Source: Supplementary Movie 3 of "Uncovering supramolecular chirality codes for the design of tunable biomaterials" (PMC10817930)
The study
The authors make short synthetic peptides derived from the amyloid-β core, which self-assemble into β-sheet structures, and test how sequence, solvent and temperature affect the shape and twist handedness of the assemblies.

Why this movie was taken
It follows assemblies in real time during heating. No cells are present. The peptide is Fmoc-FFFF-PEG2, aged (assembled for 2 h at room temperature, not previously heated), in an area with more isolated structures; a companion movie shows a network. Green is thioflavin T, a dye that stains the assemblies. Confocal (Airyscan, 63x oil), sample in 10% HFIP with 20% glycerol. Single panel, maximum-intensity projection, frames registered in ImageJ, so overall drift may be partly corrected. The clock in the frames runs from 00:00 to 08:45 min; the temperature is not printed in the first and last frames. Scale bar 5 µm. The blue and green emblem at lower left is a logo, not sample.

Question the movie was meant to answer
What happens to the form, width and integrity of individual peptide structures, if anything, as the sample is heated?

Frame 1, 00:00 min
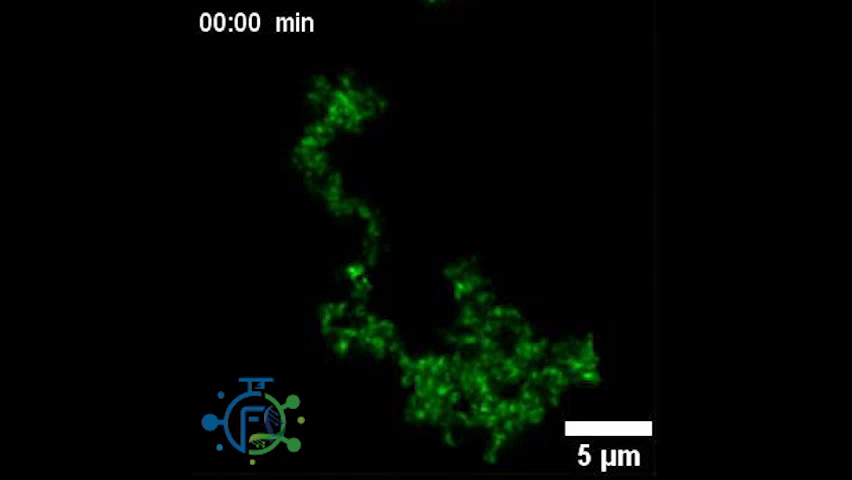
Fmoc-FFFF-PEG2 is a short amyloid-β-derived peptide that builds supramolecular structures without any cell. Its four phenylalanines can hydrogen-bond into β-sheets, while stacking of their rings and of the Fmoc cap drives the sheets together; the short PEG tail probably keeps the surfaces solvated and limits further packing. Thioflavin T typically brightens when its rotation is restrained in grooves along β-sheets, so its signal reports dye-binding assemblies rather than free peptide, and it can also change with temperature or dye binding (PMC2966444). The bonds are non-covalent, so heating tests whether two hours of ageing has left the peptide in its most stable arrangement or in a kinetic trap from which it can melt, break up or reorganise.

At the start, the peptide is assembled but loosely organised. A winding strand, about 1 µm wide on average and thinnest midway, links a tufted end to a porous cluster about 11 µm across. The grainy, uneven thioflavin T signal suggests many small aggregates or short fibrils stuck together, far thicker than any single β-sheet filament; in other work, Fmoc-FFFF without PEG forms small spheres and clusters of submicrometre-wide plates from HFIP and water (PMC7766750). No smooth fibre or twist is resolved. The annealed peptide's helical ribbon in the study's tomogram is only about 60 nm wide and repeats about every 100 nm, finer than the roughly 140 nm resolution typical of Airyscan (PMC9467510), so handedness cannot be read here. The projection may also make separate pieces at different depths look joined.

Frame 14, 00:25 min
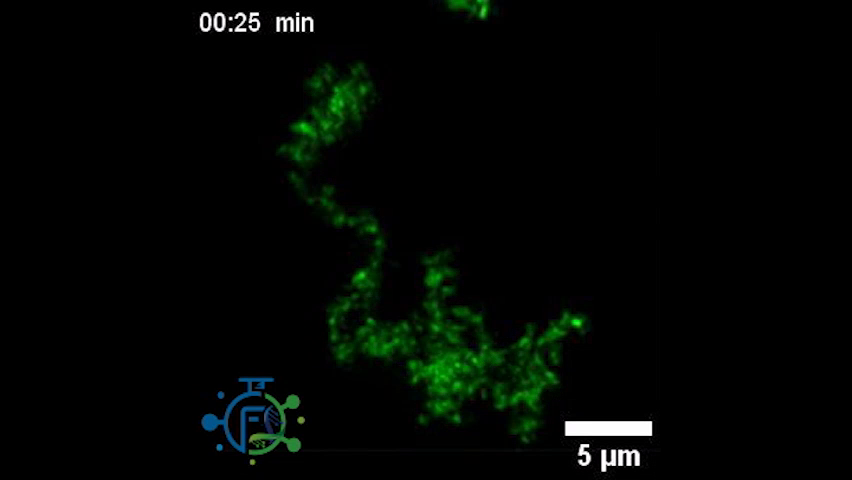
The assembly bends and changes shape but does not come apart, which suggests small, fairly stiff aggregates joined by relatively few flexible contacts. In 25 s its parts shift relative to one another, so whole-object drift alone cannot explain the change. The large cluster goes from a compact porous mass to two lobes with a narrower link, its outer edge now drawn into a slender arm with a bright tip. The strand below the upper tuft thins to about 1 µm or less and becomes patchy, while the tuft looks longer and denser.

The cluster's projected area falls by about a fifth, from roughly 60 to 48 µm², whereas the tuft keeps its area. Thermal jostling or heating-driven flow probably moves these hinges, and folding or tumbling in depth could hide this much material, so neither the shrinkage nor the strand's thinning is yet evidence of peptide loss. The grains keep a similar size and thioflavin T brightness, giving no sign of widespread melting, and no smooth or twisted fibre has formed. Another aggregate has moved further into view beyond the tuft, probably by drift rather than growth.

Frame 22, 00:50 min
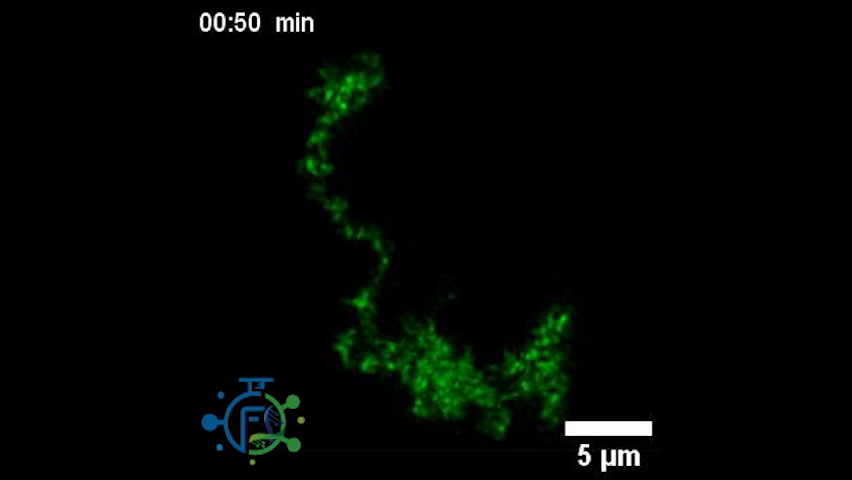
The assembly keeps rearranging as a connected object, and the movement is uneven: its side arms fold or turn while the main strand holds its course. The roughly 3 µm arm that stood up from the central lobe is gone, leaving a faint speck, and that lobe is now more filled in. The outer lobe has lost its slender, bright-tipped arm and become a broad wedge, joined to the centre by little more than a thin thread. Loosely attached arms probably swung into or behind the lobes; loss of an arm by dissolution or detachment is possible, but the 25 s step hides the path.

The strand keeps the same S-shaped bends, so some contacts hold its shape better than my earlier picture of flexible hinges implied. The tuft now looks shorter, with a beaded chain below it, so its earlier lengthening was probably reorientation rather than growth. Grain texture and thioflavin T signal are broadly unchanged, so there is still no clear melting or smooth fibre. The neighbouring aggregate has left view, consistent with drift.

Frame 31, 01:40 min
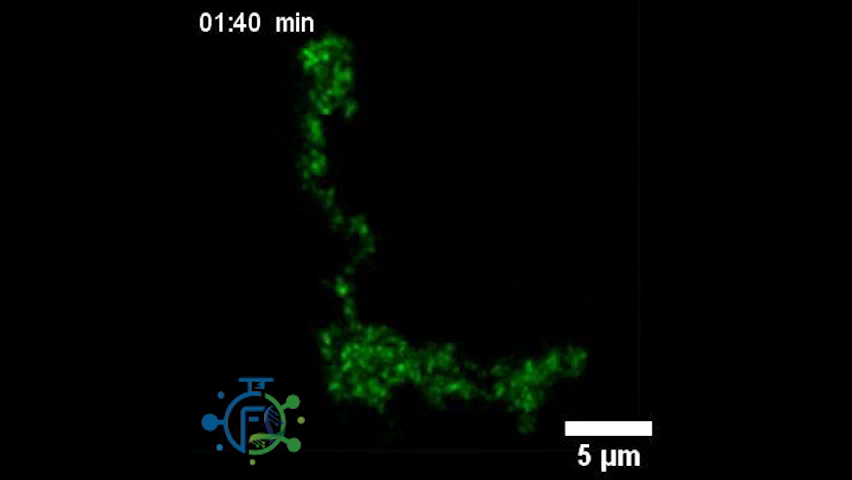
The assembly swings between open and closed shapes while its parts stay linked, which favours folding and turning of a preformed aggregate over growth or melting. By 01:15 the gap between the two lobes had filled to give a continuous band about 15 µm long, with a short arm standing up from it and a slender arm at its outer end. By 01:40 the gap has reopened, leaving a dense lobe beneath the strand, a thin bridge and a forked outer lobe. If the standing arm is the one missing at 00:50, it was hidden then, which weakens the dissolution or detachment I allowed for.

Yet the lobes have not regained their first extent: they now cover about 41 µm², a third less than at 00:00, while the tuft is unchanged. Dimming of the dye would affect both, so the lobes have either packed into overlap in depth, tilted beyond the imaged depth, or shed peptide; this projection cannot separate these.

The strand keeps its S-shaped course, but its lower half now looks patchier. Those gaps could be weakening contacts or segments tilted in depth. The tuft has turned upright and appears fuller, probably by rotation. Grain size and thioflavin T brightness within the grains remain similar, so the peptide packing shows no clear response to heating; the brief elongated grains at 01:15 may reflect motion during scanning rather than new fibres.

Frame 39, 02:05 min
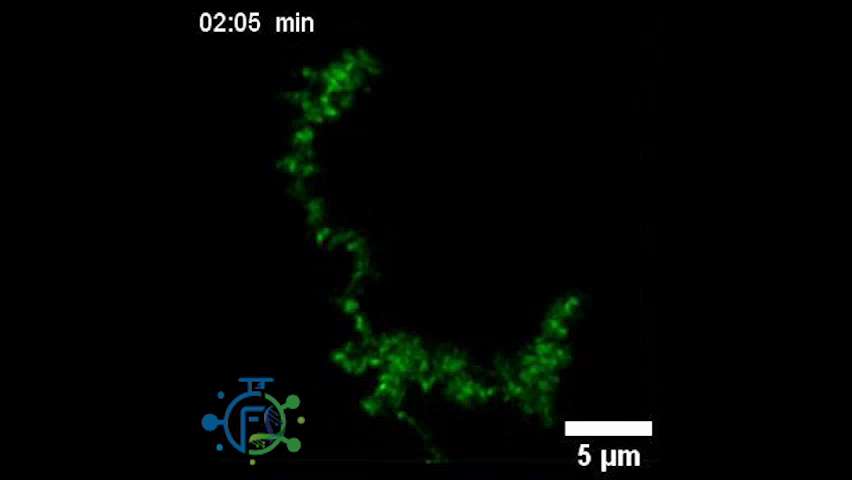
The assembly keeps flexing without breaking, and its pieces turn by different amounts, as expected of stiff clumps joined by compliant contacts. The outer lobe's arm now points steeply upward, giving that lobe a span of about 7–8 µm, while its thin bridge to the centre persists. The tuft leans over and looks narrower, and the upper strand bows outward but keeps its S-shaped bends. The lower strand still connects and looks less broken around its bend, so the earlier gaps were more likely tilt or depth than contacts progressively failing.

The central lobe opens into separate knobs, probably by unfolding or being seen from another side. A faint thread, at least 3–4 µm long, now runs below it to the edge of the imaged area. A weak patch lay there at 01:40, so the thread probably moved into view; rapid growth cannot be excluded but is less likely. Thioflavin T signal and grain size show no clear loss, so heating has not visibly melted the peptide packing.

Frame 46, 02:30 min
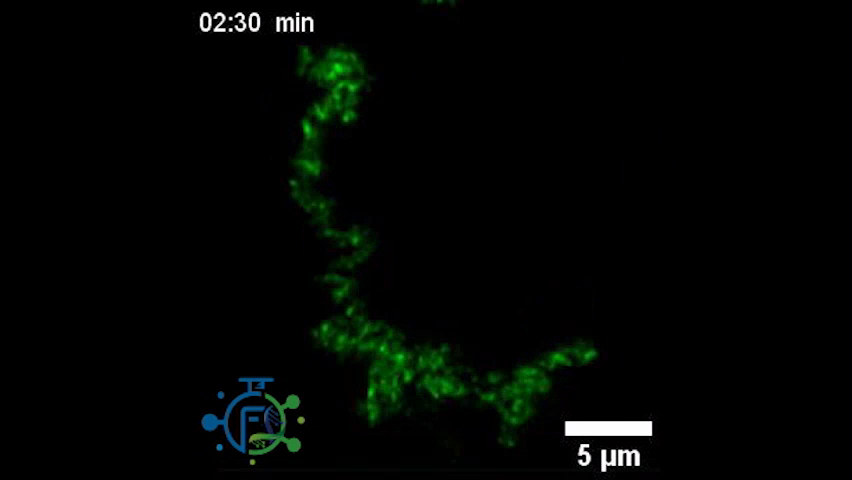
The assembly folds further while staying linked, and the strand now takes part: its lower half, a single smooth bend before, becomes a zigzag with turns about 2–3 µm apart. This weakens my view that the strand's contacts firmly hold its S-shape. The strand probably buckled or turned so that bends hidden in depth became visible. Movement during scanning can also make a zigzag, and its turns are far larger than any molecular twist, so it is not evidence of a helical twist.

The outer lobe's arm swings down by roughly 40° and stays attached, as a stiff clump on a compliant hinge would. The bridge to the central lobe looks sparser and beaded, with no clear separation; the dimmest link in the chain is now inside the zigzag itself, between two of its turns. The tuft rounds up, probably by turning.

The faint thread below the central lobe has nearly vanished, more likely out of the imaged depth than dissolved, because the neighbouring grains keep their size and thioflavin T signal. Heating still produces no clear melting.

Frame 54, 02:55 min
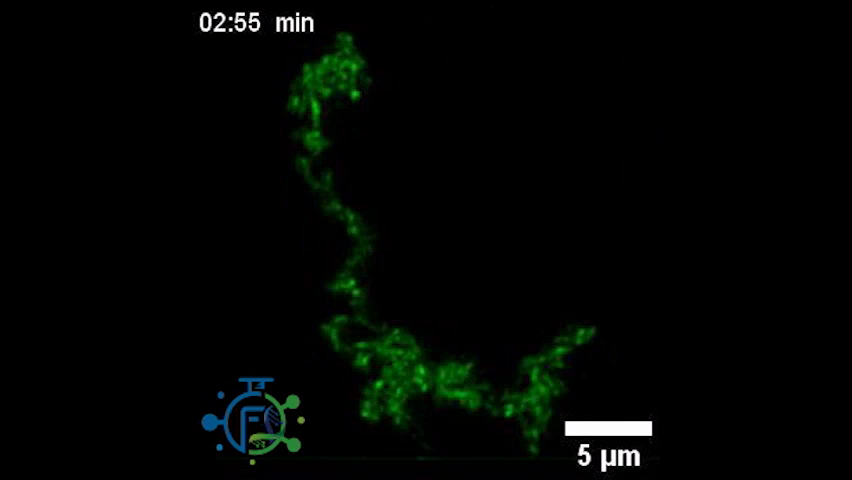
The assembly partly reverses its last fold, so the strand's contacts are compliant and its shapes are not locked in. The zigzag in the lower strand relaxes to a gentler bend with one kink near its base. That favours temporary buckling, tilt or scan motion over a lasting coil, and gives no support for a helical twist.

The central lobe opens where the strand joins it: a filled wedge becomes a hook around a dark pocket about 1 µm wide, and only a faint thread connects strand and lobe there. This junction now looks as weak as the bridge to the outer lobe, which still holds as that lobe shifts about 1 µm outward and its arm tilts up again. The tuft turns, leaving a straight neck about 2 µm long beneath it, perhaps a stretched or realigned link.

Much of the strand is thinner and dimmer. Heat may be loosening grains from it, but earlier thinning reversed, so tilt remains likelier. The lobes keep their grain size and thioflavin T signal, with no clear melting.

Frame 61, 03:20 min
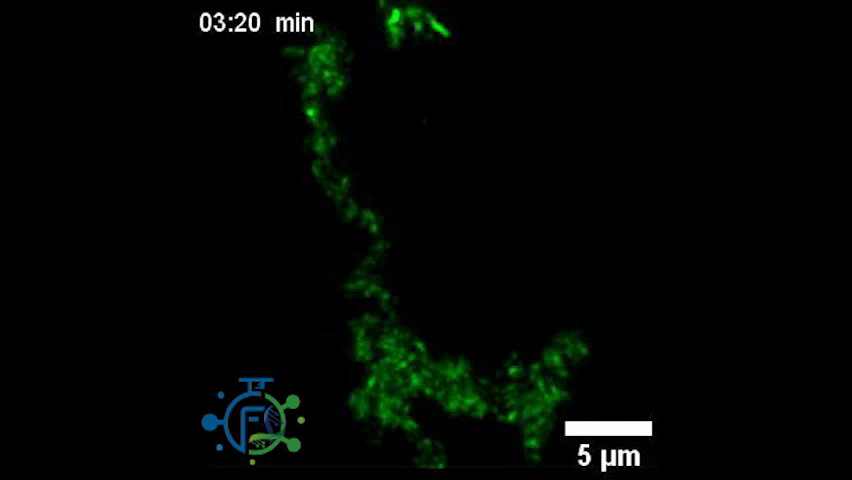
The assembly gathers in again without breaking, and both links I called weak survive. The hook where the strand meets the central lobe folds back against the lobe, closing most of the dark pocket, while the two halves of the lobe merge into a fuller mass. The strand still joins through a sparse run of grains, and its thinner upper part now looks fuller and straighter, so its earlier thinning was more likely tilt than heat-driven loss. The outer lobe's arm becomes shorter and thicker, probably by turning in depth, and its bridge stays beaded.

A faint looped clump, about 1.5 µm wide, appears below the central lobe where the thread had faded, consistent with one flexible appendage moving in and out of the imaged region.

A neighbouring aggregate enters beyond the tuft, probably by drift. Its brighter, straight segment, about 1.5 µm long, could be a stiffer bundle, but I cannot say heating formed it. Within the main assembly, grains and thioflavin T signal show no clear melting.

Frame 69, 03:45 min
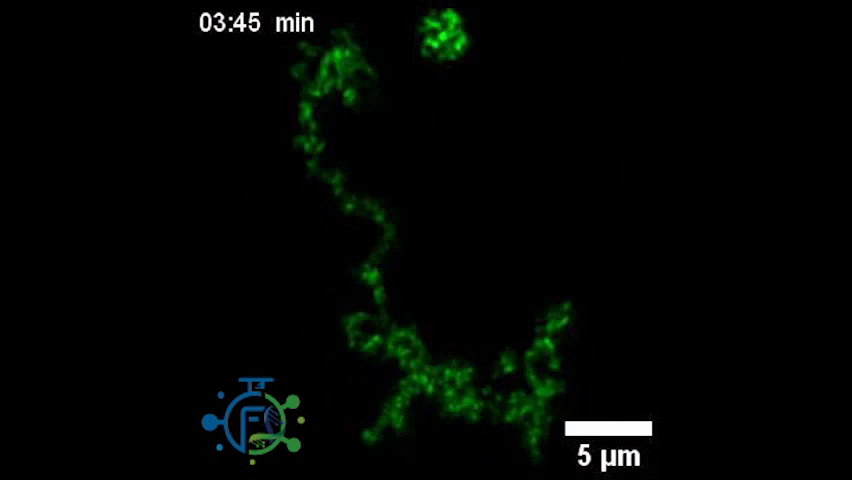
The assembly opens into a sparser framework that still looks linked, suggesting that its dense lobes are partly folded chains of grains. The central lobe, a filled mass at 03:20, now shows two rings about 2 µm wide and a slender arm nearly 5 µm long. The outer lobe opens around a similar ring, and the tuft spreads into an arch. Unfolding or turning in depth probably exposes these gaps. Heat may also be loosening contacts or removing peptide, since the projected area shrinks, but the remaining grains keep their thioflavin T signal, so melting is not established.

The lower strand's bend straightens into a thin, beaded link, again showing compliance. The looped clump below the central lobe disappears, perhaps folded in or out of depth.

The neighbouring aggregate now looks like a compact, granular cluster about 3 µm across. If it is the same object, its straight segment at 03:20 was more likely orientation or scan motion than a stiff bundle.

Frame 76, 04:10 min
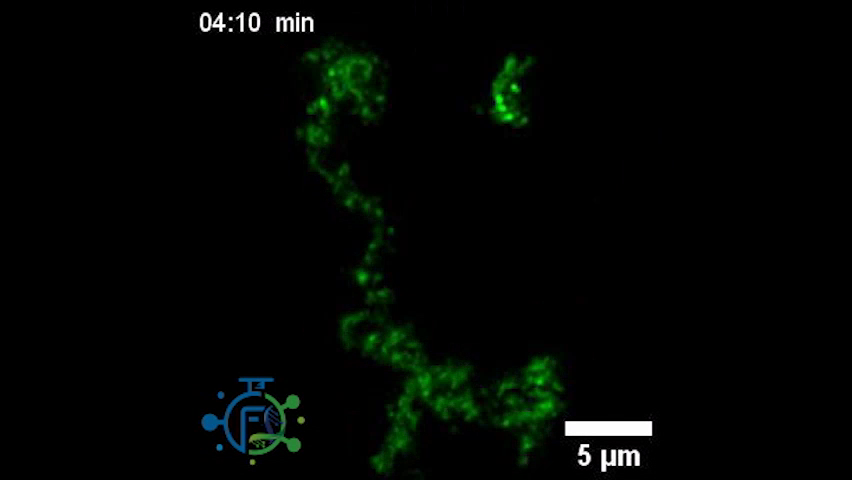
The assembly partly closes again but keeps its overall layout, so its pieces are still moving about existing contacts. The outer lobe's upward arm, about 3 µm long, is gone and the lobe is denser, as if the arm folded onto it or turned in depth. One of the central lobe's two rings fills in, while the other remains a hook. The lobes look fuller, but their total projected area stays near 37 µm², so grains have been redistributed rather than regained, and the peptide loss I allowed for at 03:45 is neither supported nor excluded.

The lower strand is now the clearest place to watch for breakage: its thin, beaded link becomes a scattered row of grains with small dark gaps. Heat may be loosening grain contacts, but tilt or motion during scanning could also separate them, and earlier gaps closed.

The neighbouring cluster, if the same object, moves about 5 µm and changes from round to crescent-shaped. It is probably an irregular, unattached aggregate tumbling by diffusion or flow. Thioflavin T still marks bright grains throughout, with no clear melting.

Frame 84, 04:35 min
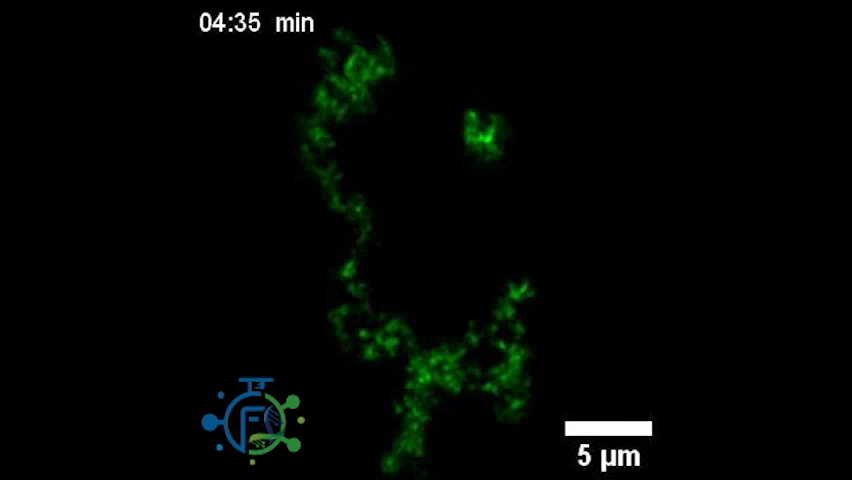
The assembly unfolds again at its outer end, supporting compliant links between stiffer pieces. The outer lobe shifts about 2 µm toward the centre and narrows, while an arm nearly 4 µm long stands up from it. The arm missing at 04:10 was therefore probably folded in or tilted in depth, not dissolved. A sparse run of grains now partly rims a dark pocket between the outer and central lobes, perhaps a second contact or just overlap in projection.

The lower strand remains patchy, but its sections stay aligned and the dark gaps do not widen steadily, so this is not clear breakage. The weakest spot has spread to the central lobe's hook, which is now broken into clumps; loosening and tilt both fit. By contrast, the leg below that lobe keeps its length and direction, so it is probably stiffer or better anchored.

The neighbouring cluster moves about 3 µm and turns from crescent to notched block, consistent with free tumbling. Thioflavin T still marks similar grains, with no clear melting.

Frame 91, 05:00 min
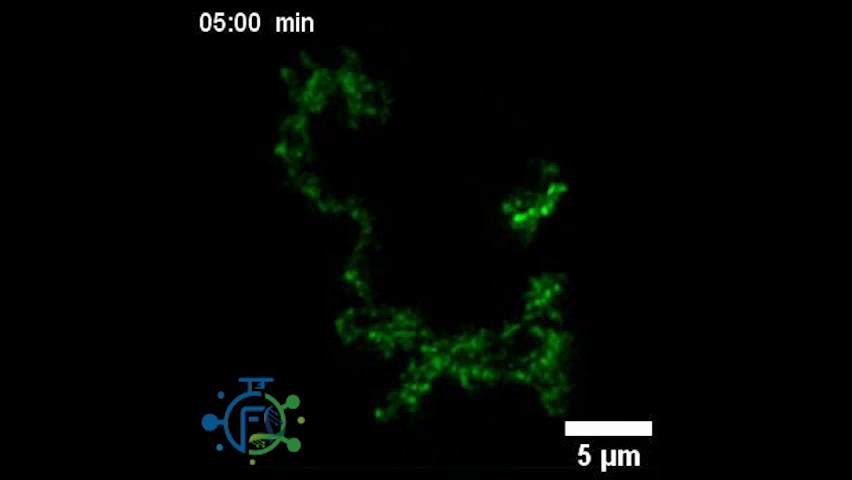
The assembly stretches back out without breaking. The outer lobe swings about 2 µm away from the centre, yet rows of grains still run along both sides of the dark pocket between them, now drawn out to about 2 µm. A second contact is therefore more likely than chance overlap, and two links could explain why this bridge keeps surviving.

The leg below the central lobe swings by roughly 30° and looks shorter, correcting my view that it was better anchored; it is probably another hinged clump. The hook refills into an elongated mass and the lower strand's gaps narrow, favouring tilt over heat-driven loosening. The lobe's streaked grains may reflect motion during scanning. The tuft reopens into an arch, much as at 03:45, so it is probably a folded chain.

The neighbouring cluster tumbles about 5 µm toward the outer lobe, showing a beaded, bright edge, but does not touch it. Thioflavin T still marks similar grains, with no clear melting.

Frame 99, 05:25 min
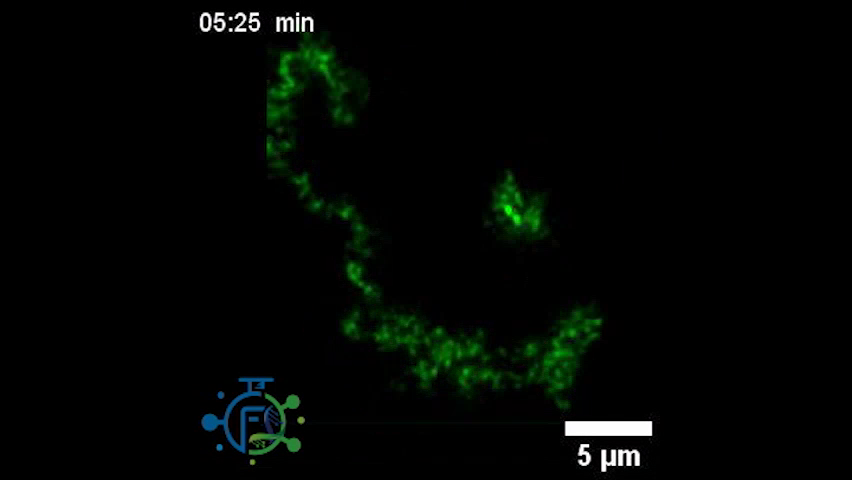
The assembly stays linked while its side pieces swing again, supporting stiff clumps on compliant contacts. The outer lobe's upright arm, nearly separate at its base before, tilts outward by roughly 40° and now merges into a slanted, filled band, so that gap was not a break. The leg below the central lobe almost vanishes, leaving faint specks. It probably folded up or tilted out of depth, as other arms have; detachment cannot be excluded.

The two rows bridging the lobes become sparse dots, and the hook's end looks separated from the central lobe by a small gap. Heat may be loosening these contacts, but earlier thinning reversed. The tuft narrows into a hairpin, which fits a folded chain; its outer side is cut off by the edge of the imaged area, not eroded.

The neighbouring cluster turns from a bar to a V and shifts only about 1 µm. It had come no nearer than about 2 µm to the arm, and now lies more than 4 µm from it, so whether the two would stick has not been tested. Thioflavin T grains look similar, with no clear melting.

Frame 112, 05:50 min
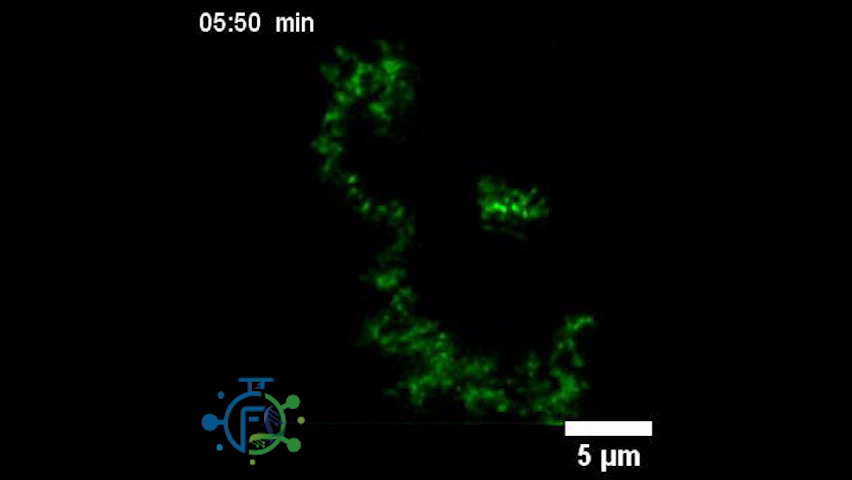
The strand swings as a unit about its junction with the central lobe, carrying its bends along, so that junction acts as a compliant hinge. Its upper part and the tuft move roughly 3 µm toward the outer lobe and its lower part about 2 µm, while the lobes barely shift sideways; drift alone would move everything equally. The gap at the hook's end closes as grains refill it, so it was probably tilt or depth rather than heat-driven breakage.

The tuft's outer side, previously cut off, is back in view with its grains intact, and its hairpin has folded into a fuller loop. The outer lobe's filled band thins to a curved, beaded arm about 3 µm long over a denser base, probably by turning or folding, though its lower margin now meets the edge of the imaged area. The two rows to the central lobe persist.

The neighbouring cluster turns from a V to a bar with little travel. Thioflavin T signal still shows no clear melting.

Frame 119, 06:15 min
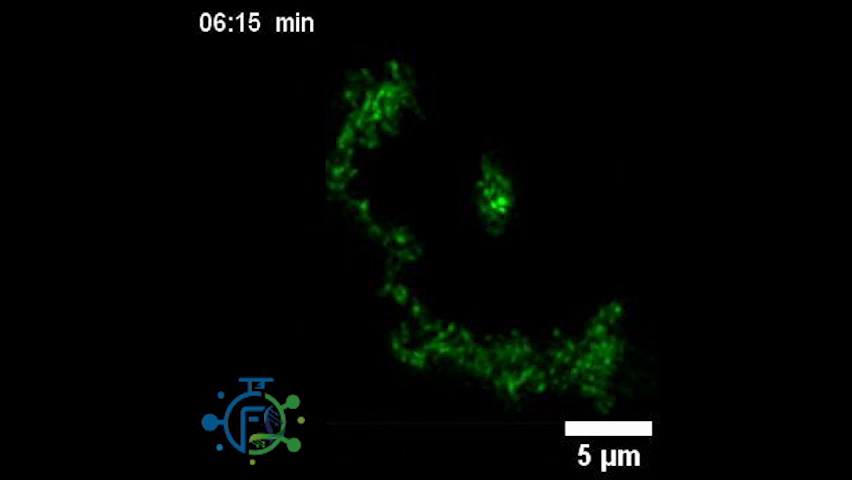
The assembly stays linked while mass shifts between its folded and extended parts, as expected of clumps turning on compliant contacts. The outer lobe, a curved beaded arm at 05:50, becomes a filled wedge about 6 µm tall. The central lobe flattens into a long band reaching toward it, and the dark pocket between their two rows fills with grains. Folding or turning in depth probably brings existing grains into view, since growth would not explain the repeated opening and closing. The outer lobe's lower margin is back in view, intact.

The lower strand thins to a chain of knots about 1 µm across, joined by faint links. Stretching or tilt could do this; heat-loosened contacts remain possible, but no gap clearly separates the pieces. The tuft's loop closes into a dense clump, again favouring a folded chain.

The neighbouring cluster turns from a bar to an upright spindle, still free. A faint thioflavin T haze beyond the outer lobe could be out-of-depth material or released grains. The bright grains themselves persist, with no clear melting.

